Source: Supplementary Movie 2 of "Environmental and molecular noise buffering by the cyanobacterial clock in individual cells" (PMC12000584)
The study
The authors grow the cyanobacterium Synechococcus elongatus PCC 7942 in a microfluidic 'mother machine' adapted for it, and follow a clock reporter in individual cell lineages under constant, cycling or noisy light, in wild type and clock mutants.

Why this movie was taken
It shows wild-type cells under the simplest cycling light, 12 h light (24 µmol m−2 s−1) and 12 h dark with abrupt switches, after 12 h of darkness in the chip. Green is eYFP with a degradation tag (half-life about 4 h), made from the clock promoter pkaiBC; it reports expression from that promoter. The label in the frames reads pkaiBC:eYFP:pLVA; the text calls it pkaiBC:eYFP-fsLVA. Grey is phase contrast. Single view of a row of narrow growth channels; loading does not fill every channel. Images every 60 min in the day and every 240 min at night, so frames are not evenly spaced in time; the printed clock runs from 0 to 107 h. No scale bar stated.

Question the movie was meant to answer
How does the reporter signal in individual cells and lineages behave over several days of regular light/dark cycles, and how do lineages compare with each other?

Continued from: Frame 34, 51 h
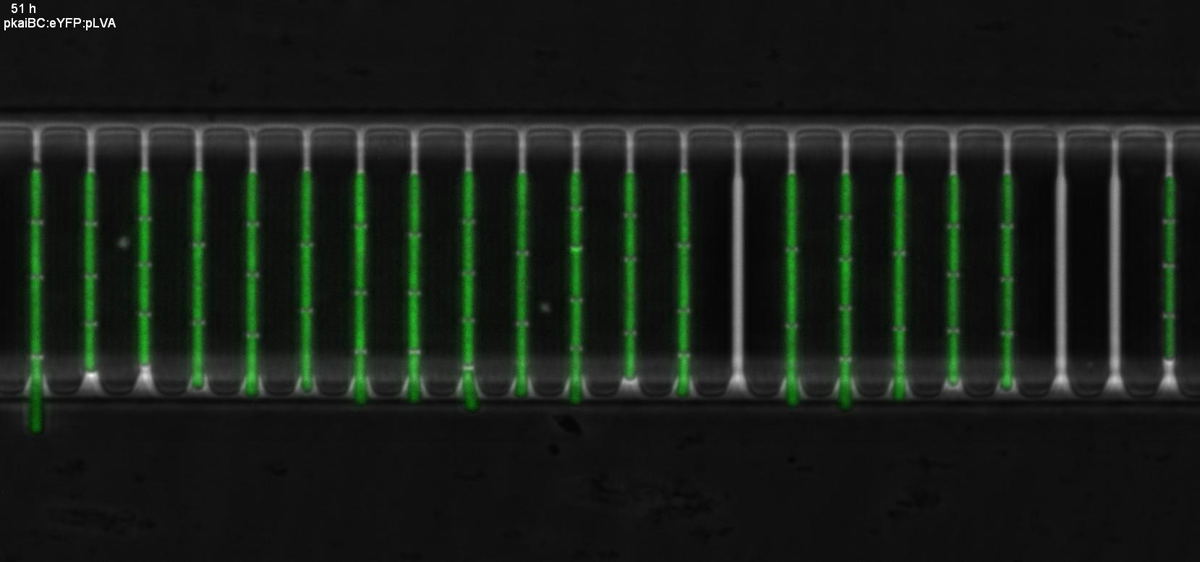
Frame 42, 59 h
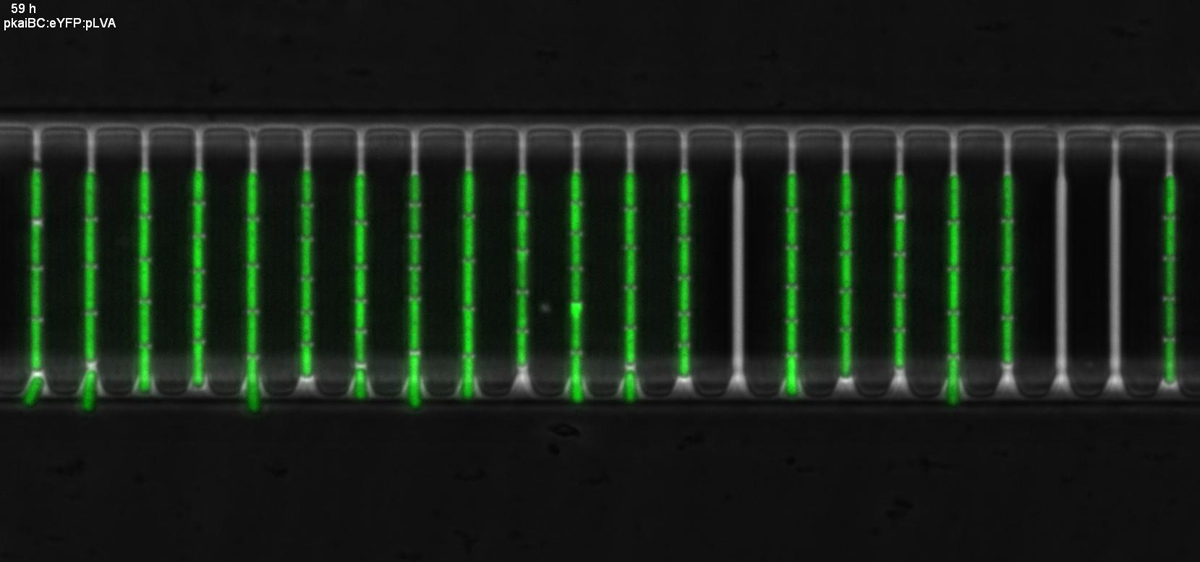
The kaiBC promoter has probably risen for a third afternoon, after the usual morning loss of eYFP. The cells keep dimming to a low at about 54 h, so any synthesis at 51 h was still below removal. They recover by 55–56 h and climb steeply through 58–59 h. The low again falls about 6 h after dawn, with lineages reaching it within about an hour and a half of each other. This repeated timing fits clocks held in step by the shared light cycle, but cannot separate clock control from a direct light-driven delay.

Growth stays fast: the persistent polar spot moves outward as the cells between it and the narrow end lengthen about 75–80% in 8 h, roughly 7% per hour. All 19 founder cells divide between 52 and 57 h, seven of them twice, yet their lineages keep the common timing. Such midday clustering is known in this species, where most divisions fall 4–10 h after dawn under graded light cycles (PMC6275512). The spot remains bright even at the reporter's low, so it probably escapes proteolysis. The far-end file still rises to a lower level, while growth keeps expelling outer cells.

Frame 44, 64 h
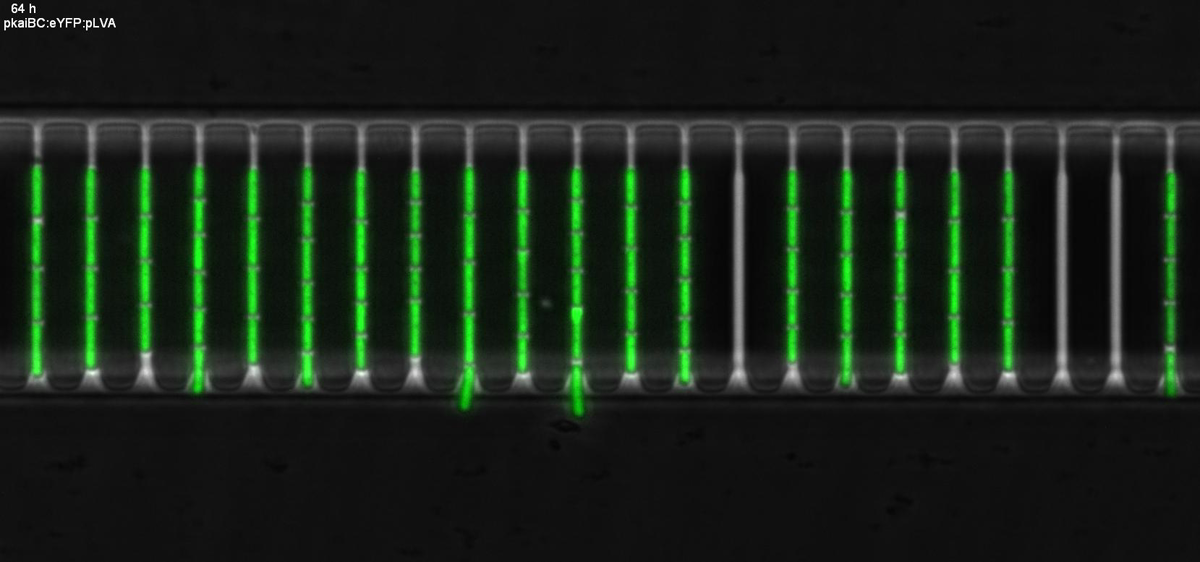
The cells finish their third day still growing and adding eYFP, and the dark then stops growth while the reporter is kept and rises a little more. From 59 to 60 h, when lights-off is due, files with traceable division sites lengthen about 6–7% and every lineage brightens, so synthesis still outruns loss up to dusk. From 60 to 64 h the same sites stay put, and the polar spot does not advance further.

Every lineage is brighter at 64 h than at 60 h, by about 7–19%, including inner cells of one file that lagged their relatives and the far-end file. This third repeat strengthens the case for late translation or chromophore maturation with slowed degradation. Clipping of about a tenth of the signal makes the gain a slight underestimate. These inner cells stay somewhat dimmer, so levels vary within a lineage as well as between lineages.

Most protruding cells detach by 60 h. One more is lost in darkness without elongation, fitting removal by flow.

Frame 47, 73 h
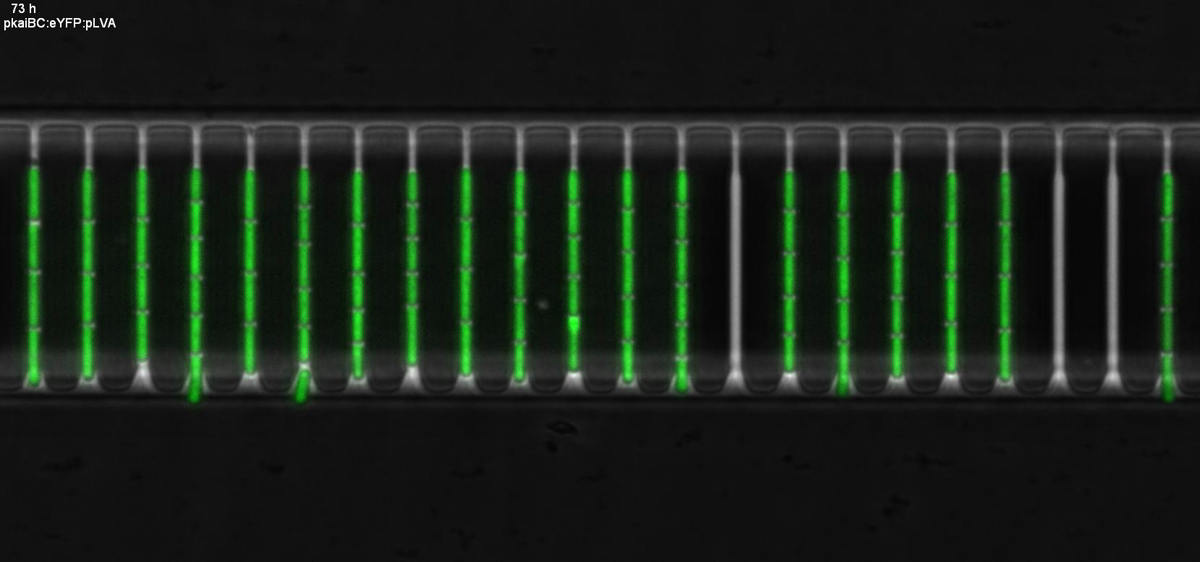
The cells wait out the rest of the third night with growth arrested and most of their eYFP intact, then resume both growth and reporter clearance within an hour of light. From 64 to 72 h, division sites keep their spacing within each file and the signal slips only slightly, although 8 h at a 4 h half-life without synthesis would leave about a quarter. By 73 h every lineage dims clearly while traceable files lengthen only about 4–7%. Light therefore probably restarts energy-dependent proteolysis while the kaiBC promoter is low. This third similar dawn shows how closely the reporter drop follows the light switch, so it cannot by itself report clock phase.

The polar spot again stands out as its surroundings fade. One protruding cell vanishes during darkness, as expected if flow removes it; with light, another detaches and a third tilts outward as its file grows. The far-end file remains dimmer.

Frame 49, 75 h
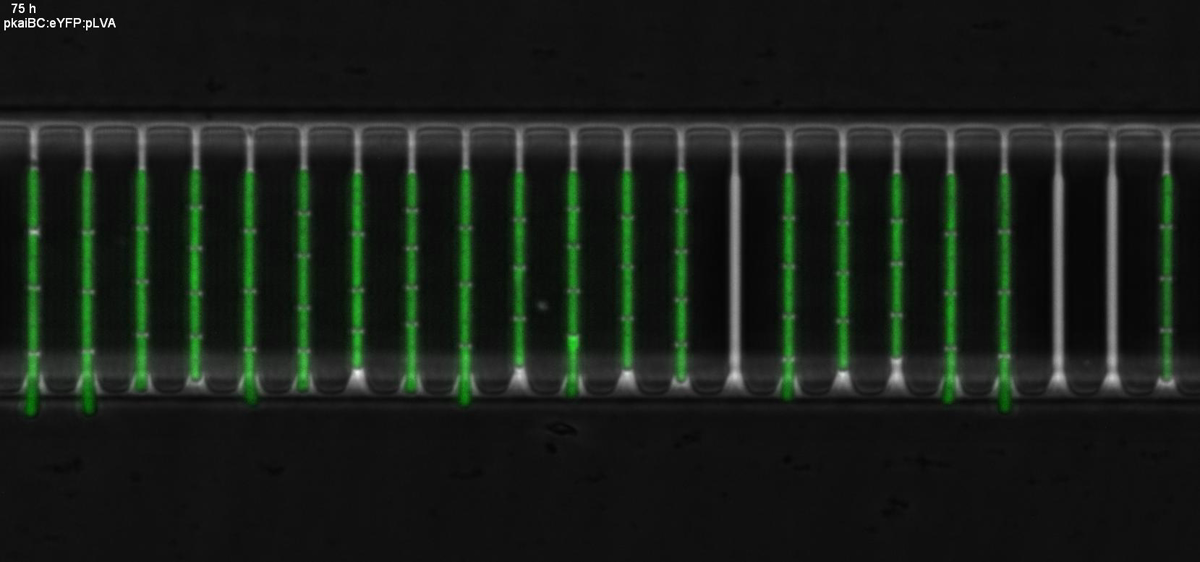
The cells go through their fourth morning as before: kaiBC promoter output stays below the rate at which eYFP is removed, while growth gathers speed. Every lineage dims at 74 h and again at 75 h, with none yet turning upward. Traceable files lengthen about 6–7% in the first hour and 8–9% in the second, roughly 15% in all. Dilution alone would therefore remove only about 13%, and a 4 h half-life acting alongside it would remove nearly 40%, which is plausible for the visible fall.

Founders and the outermost cells of the same file dim together, so position in the channel has no obvious influence on the decline. The far-end file remains dimmest. The polar spot moves outward with growth and still exceeds its surroundings, but looks fainter by 75 h; the probable aggregate may be slowly degraded or bleached rather than fully protected.

Several outer cells detach, one tilting at 74 h before vanishing, and growth pushes new ones into the supply channel.

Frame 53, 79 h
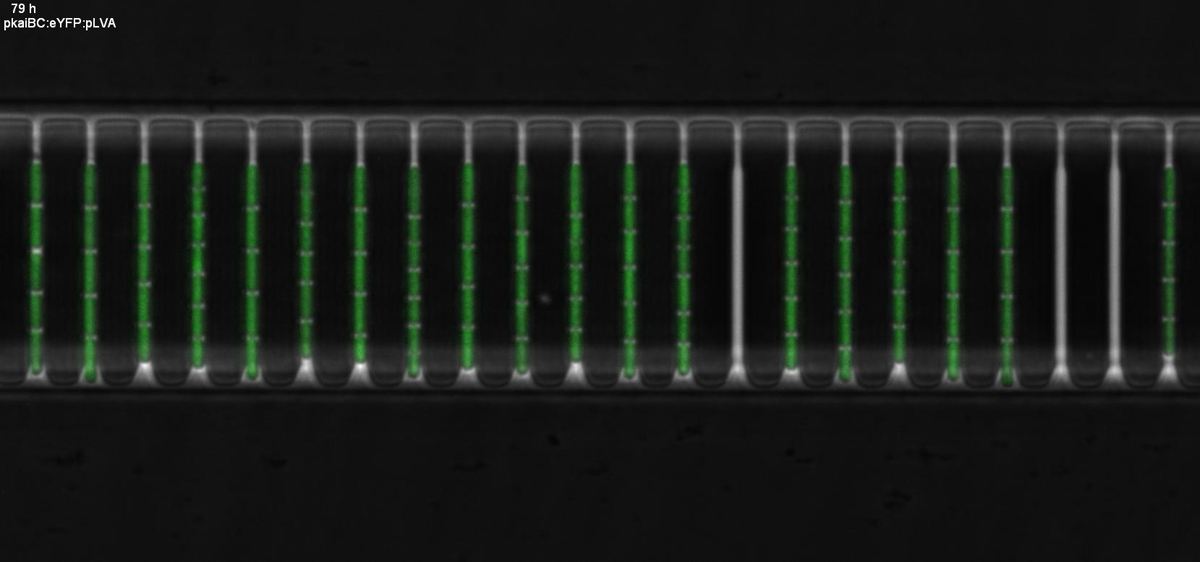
The cells pass through the daily eYFP low for a fourth time as kaiBC promoter output catches up with removal. Nearly every lineage dims through 78 h, 6 h after dawn as on earlier days, though the last hour costs only about 10%. By 79 h the signal is slightly higher in almost every lineage, by about 4%, so the upturn has just begun. Division sites show about 40% elongation in 4 h, so dilution and a 4 h half-life alone would leave only about a third of the reporter; levelling therefore requires renewed synthesis.

Sixteen of 19 founders gain a division site between 77 and 79 h, while growth is at its fastest, about 9–10% per hour. The shared night arrest and dawn restart probably align these divisions. The clock is known to narrow this window further: in graded light cycles most wild-type divisions fall 4–10 h after dawn, against 2–11 h in a clock-deletion strain (PMC6275512).

Growth and flow shed several outer cells. The cell carrying the polar spot is gone by 77 h, ending that comparison. The far-end file remains dimmest.

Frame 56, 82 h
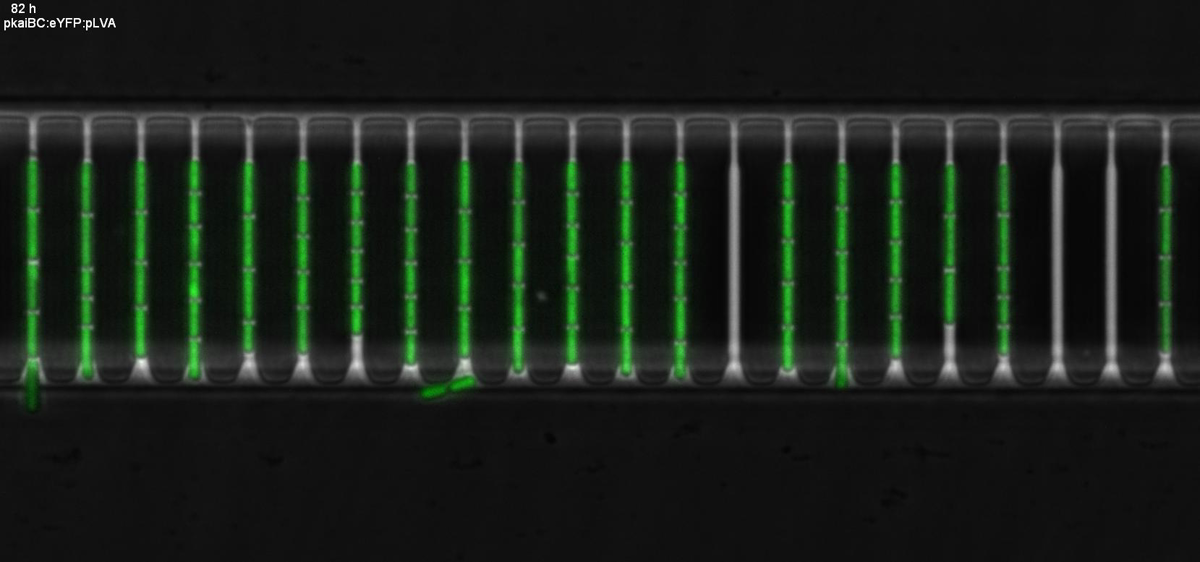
The kaiBC promoter has probably entered its fourth afternoon rise, making eYFP faster than the cells remove it. Nearly every lineage is brighter by 80 h, all clearly so at 81 h, and they climb steeply to 82 h. The upturn that began about 7 h after dawn thus continues, as on earlier days. Traceable files elongate about 9% in the first hour and 6–7% in each of the next two, so growth and a 4 h half-life would leave about half the reporter after 3 h; strong synthesis must outrun both. Growth slackens as the promoter rises although the light is unchanged.

A few remaining founders divide early in this interval, with new division sites near the narrow end by 80 h, and their lineages still join the rise. Division therefore does not visibly reset its timing. In a few files the founder-end cells brighten later than their outer relatives, while elsewhere the founder is as bright as its file. This suggests inherited or stochastic differences in output more than a fixed effect of depth.

Growth keeps expelling outer cells, including a pair now lying across a channel mouth.

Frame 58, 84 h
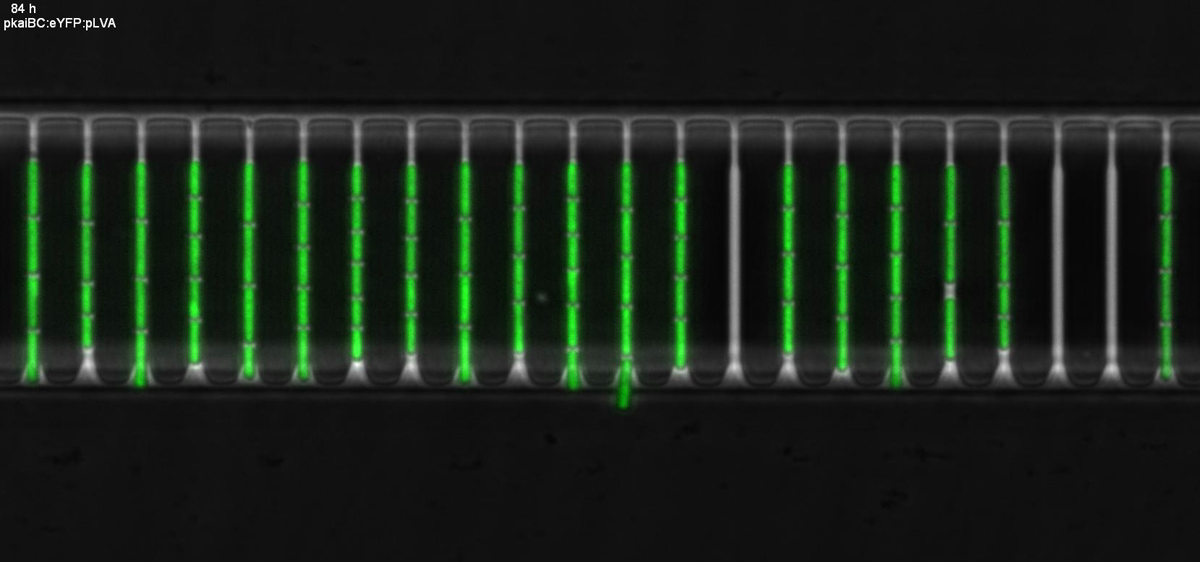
The cells reach their fourth dusk with the kaiBC promoter still driving eYFP faster than they lose it. Every lineage brightens at 83 h and again at 84 h, when lights-off is due, by about 18% and 15%. Traceable division sites show about 7% elongation in each hour. Growth and a 4 h half-life alone would leave about 62% of the reporter, so the gain requires continued synthesis. Growth is clearly below the 9–10% per hour of midday, but had already settled to this rate by 80–82 h; it slowed as the reporter turned upward and did not fall further toward dusk. The same afternoon slowdown occurred on earlier days in constant daytime light, so it may reflect the clock or the cells' own physiology.

The founder-end cells that lagged at 82 h brighten with their relatives and narrow the gap, suggesting delayed or weaker output rather than a clock out of phase. The far-end file also rises but remains among the dimmer ones.

Files keep shedding outer cells: the pair lying across one mouth is gone by 83 h, and another cell now protrudes into the supply channel.

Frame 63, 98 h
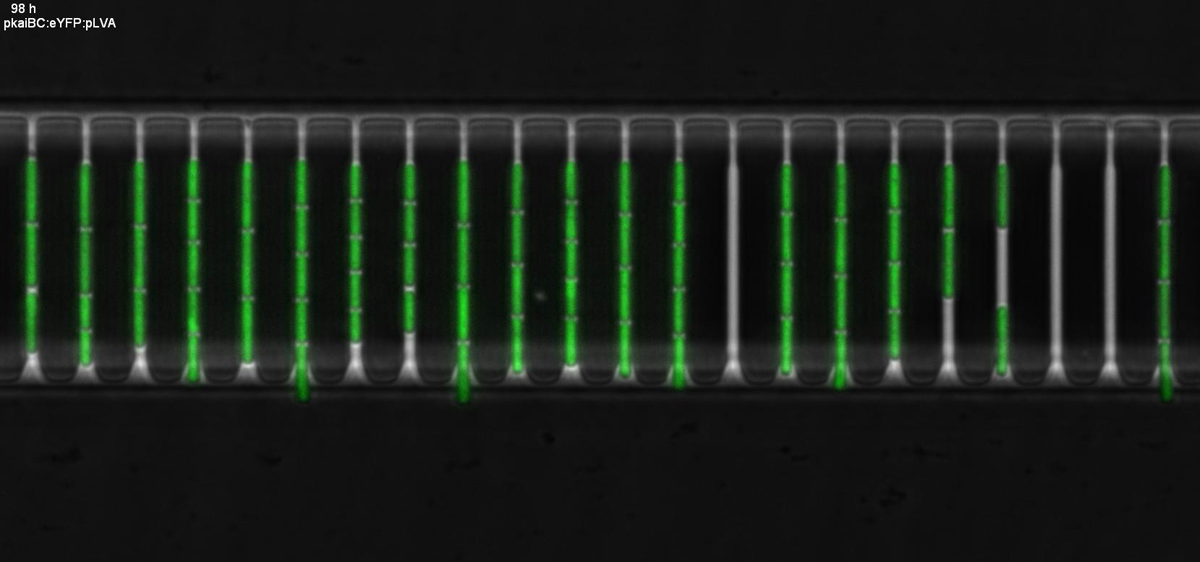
The cells spend their fourth night with growth arrested and eYFP kept, then resume growth and clearance at dawn. Every lineage is brighter at 88 h than at dusk, by about 6–18%, again pointing to late translation or chromophore maturation. The reporter then slips only slightly to 96 h, when lights-on is due, as expected if proteolysis slows in darkness. Division sites keep their spacing all night, but by 98 h traceable files lengthen about 11%. Dilution plus a 4 h half-life would remove about 36% in 2 h, close to the roughly 31% lost by 98 h.

Cells also leave in darkness. One file loses its already separated outer cells by 88 h; in its neighbour, cells slide outward between 92 and 96 h, isolating the founder at the narrow end. Without growth to push them, flow or drift probably moved them. That founder dims alongside the others after dawn, so contact with siblings is not needed for the decline. The far-end file remains among the dimmer lineages.

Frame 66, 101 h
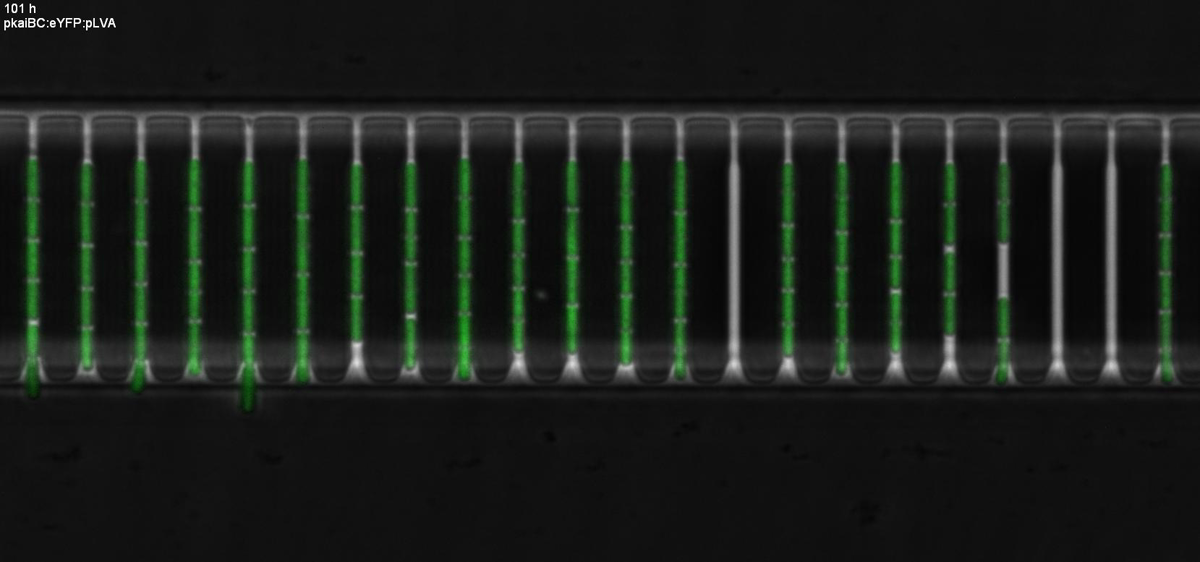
The cells continue clearing eYFP through their fifth morning, with kaiBC promoter output still below removal 5 h after lights-on. Every lineage dims hour by hour from 98 to 101 h, and none turns upward. Traceable files elongate about 7% per hour at first and about 9% in the last hour, roughly 25% overall. With a 4 h half-life, that growth would leave just under half the reporter, but about 65% remains, so renewed synthesis probably already offsets part of the loss.

Many cells divide as the signal drops: faint new division sites appear by 100 h and become common by 101 h, including in about six of the 19 founders. This repeats the midday clusters of earlier days, consistent with division aligned by night arrest and regrowth or by clock gating.

The isolated founder elongates by nearly a quarter, much like cells in contact, and keeps dimming, so neither growth nor clearance visibly needs touching siblings. Elsewhere, growth and flow shed outer cells. Brightness still varies between relatives and lineages.

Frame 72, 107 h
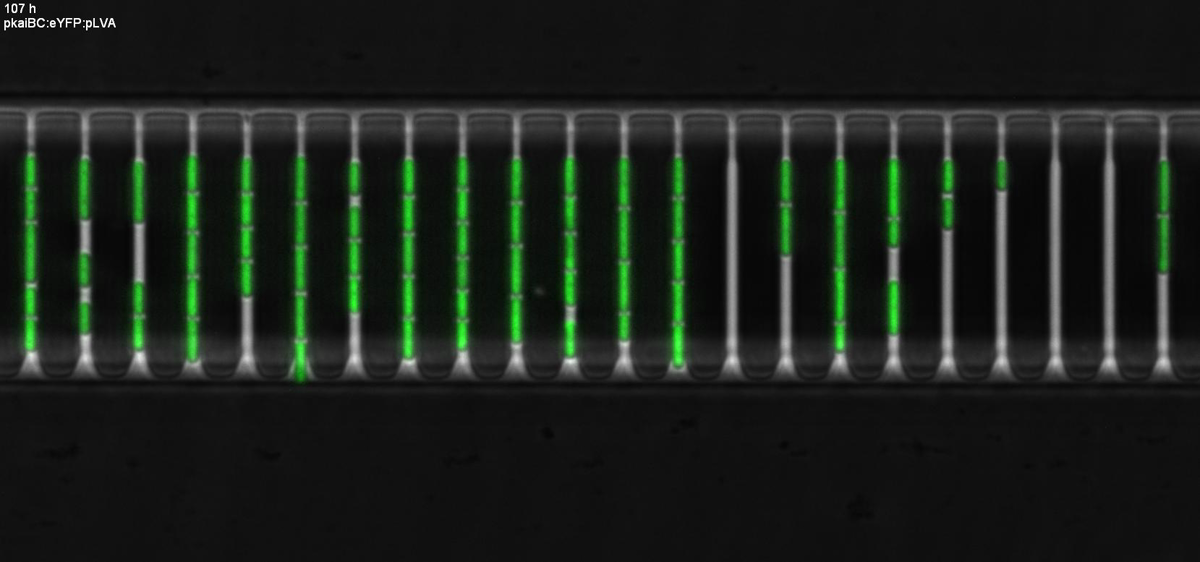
The kaiBC promoter has probably begun a fifth rise, lifting eYFP against continued loss. The cells reach their low at about 102 h, 6 h after dawn, are recovering in most lineages by 103 h and climb steeply to 107 h. Traceable files elongate roughly 9% per hour just after the low and 6–7% by the end, so dilution and a 4 h half-life would leave only about half the reporter over the last 3 h, yet it rises by about 65%.

Several files now lose inner cells too, leaving gaps or half-empty channels. Growth cannot explain losses that outpace it; flow or drift probably draws out separated daughters. The isolated founder divides and sheds its outer daughter by 102 h, then again by 107 h, leaving a short cell that brightens but stays dimmer than most.

Across five days, lineages keep common timing despite division, lost neighbours and unequal amplitudes, consistent with independent clocks held in phase by light. The same reporter goes on cycling about every 24 h in the paper's companion movie in constant light, so a dawn is not needed to start each rise, although light may still adjust its timing.

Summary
Each *Synechococcus elongatus* cell carries its own Kai clock. In other work, KaiC phosphorylation acts through SasA, CikA and RpaA to time kaiBC transcription toward dusk. Here eYFP follows the balance between synthesis from that promoter, proteolysis and growth dilution.

Cells enter the first day with eYFP probably kept from the preceding night. Each morning, growth and clearance outpace synthesis, bringing the reporter to lows near 6, 30, 54, 78 and 102 h. Promoter output then probably rises, and eYFP climbs steeply through the afternoon, up to dusk at 12, 36, 60 and 84 h and again when the movie ends at 107 h. Darkness stops elongation, yet every lineage is 6–21% brighter 4 h into the night and then loses only about 4–8% by dawn. The signal falls again within an hour of light.

Elongation follows its own daily course in constant daytime light: about 3–5% in the first hour, 8–10% per hour around midday and 6–7% before dusk. Outer cells are shed while most founders stay; on day five, several files lose inner cells too.

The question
Largely answered. The reporter cycles daily in every followed lineage. Lineages reach their lows about 6 h after dawn, within roughly two hours of each other, and this spread (standard deviation about 0.4 h) does not grow over five days, through divisions and despite lost neighbours. The frames around 5–9, 29–33, 53–57, 77–81 and 101–105 h show this best. Amplitudes differ between and within lineages; the far-end file is dimmest almost throughout, although its neighbours are dim too and uneven illumination could contribute.

Sparse night frames leave the peak time uncertain, and mild clipping slightly flattens night levels. In the paper's companion movie, the same reporter free-runs in constant light for six cycles of about 24 h after one dark period. Its first low also comes near 6 h, but the lows spread to a range of over 4 h by the sixth cycle. The rhythm therefore does not need a dawn, and the tight timing here fits independent clocks aligned by light. Clock mutants would show how much of the waveform light imposes directly.

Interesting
First, eYFP rises in every lineage after lights-off (16, 40, 64 and 88 h), then barely falls, whereas in constant light it peaks near 14 h and declines to a low near 28 h. Darkness represses kaiBC within about 30 min in this species (PMC4494158), so chromophore maturation or late translation, followed by slowed proteolysis, is the likelier explanation. I am confident of the gain and the retention, and unsure of the cause. Night imaging with translation inhibited at dusk, plus an untagged reporter, would test it.

Second, founders divide around the reporter's low on all five days: over 90% of about 100 founder divisions appear 5–9 h after dawn, and none at night. Night arrest and regrowth probably set much of this, and the clock narrows it: under graded light cycles 90% of wild-type divisions fall 4–10 h after dawn, against 2–11 h without the clock (PMC6275512). The clustering is clear; the clock's share here is unknown. The same counts in clock mutants would give it.

Third, a polar spot lasts from about 36 to 76 h and moves with its cell during growth. It may be aggregated eYFP escaping proteolysis, inherited with an old pole. This is one case, so confidence is low. Pole-age tracking, photobleaching recovery and a chaperone marker would test it.

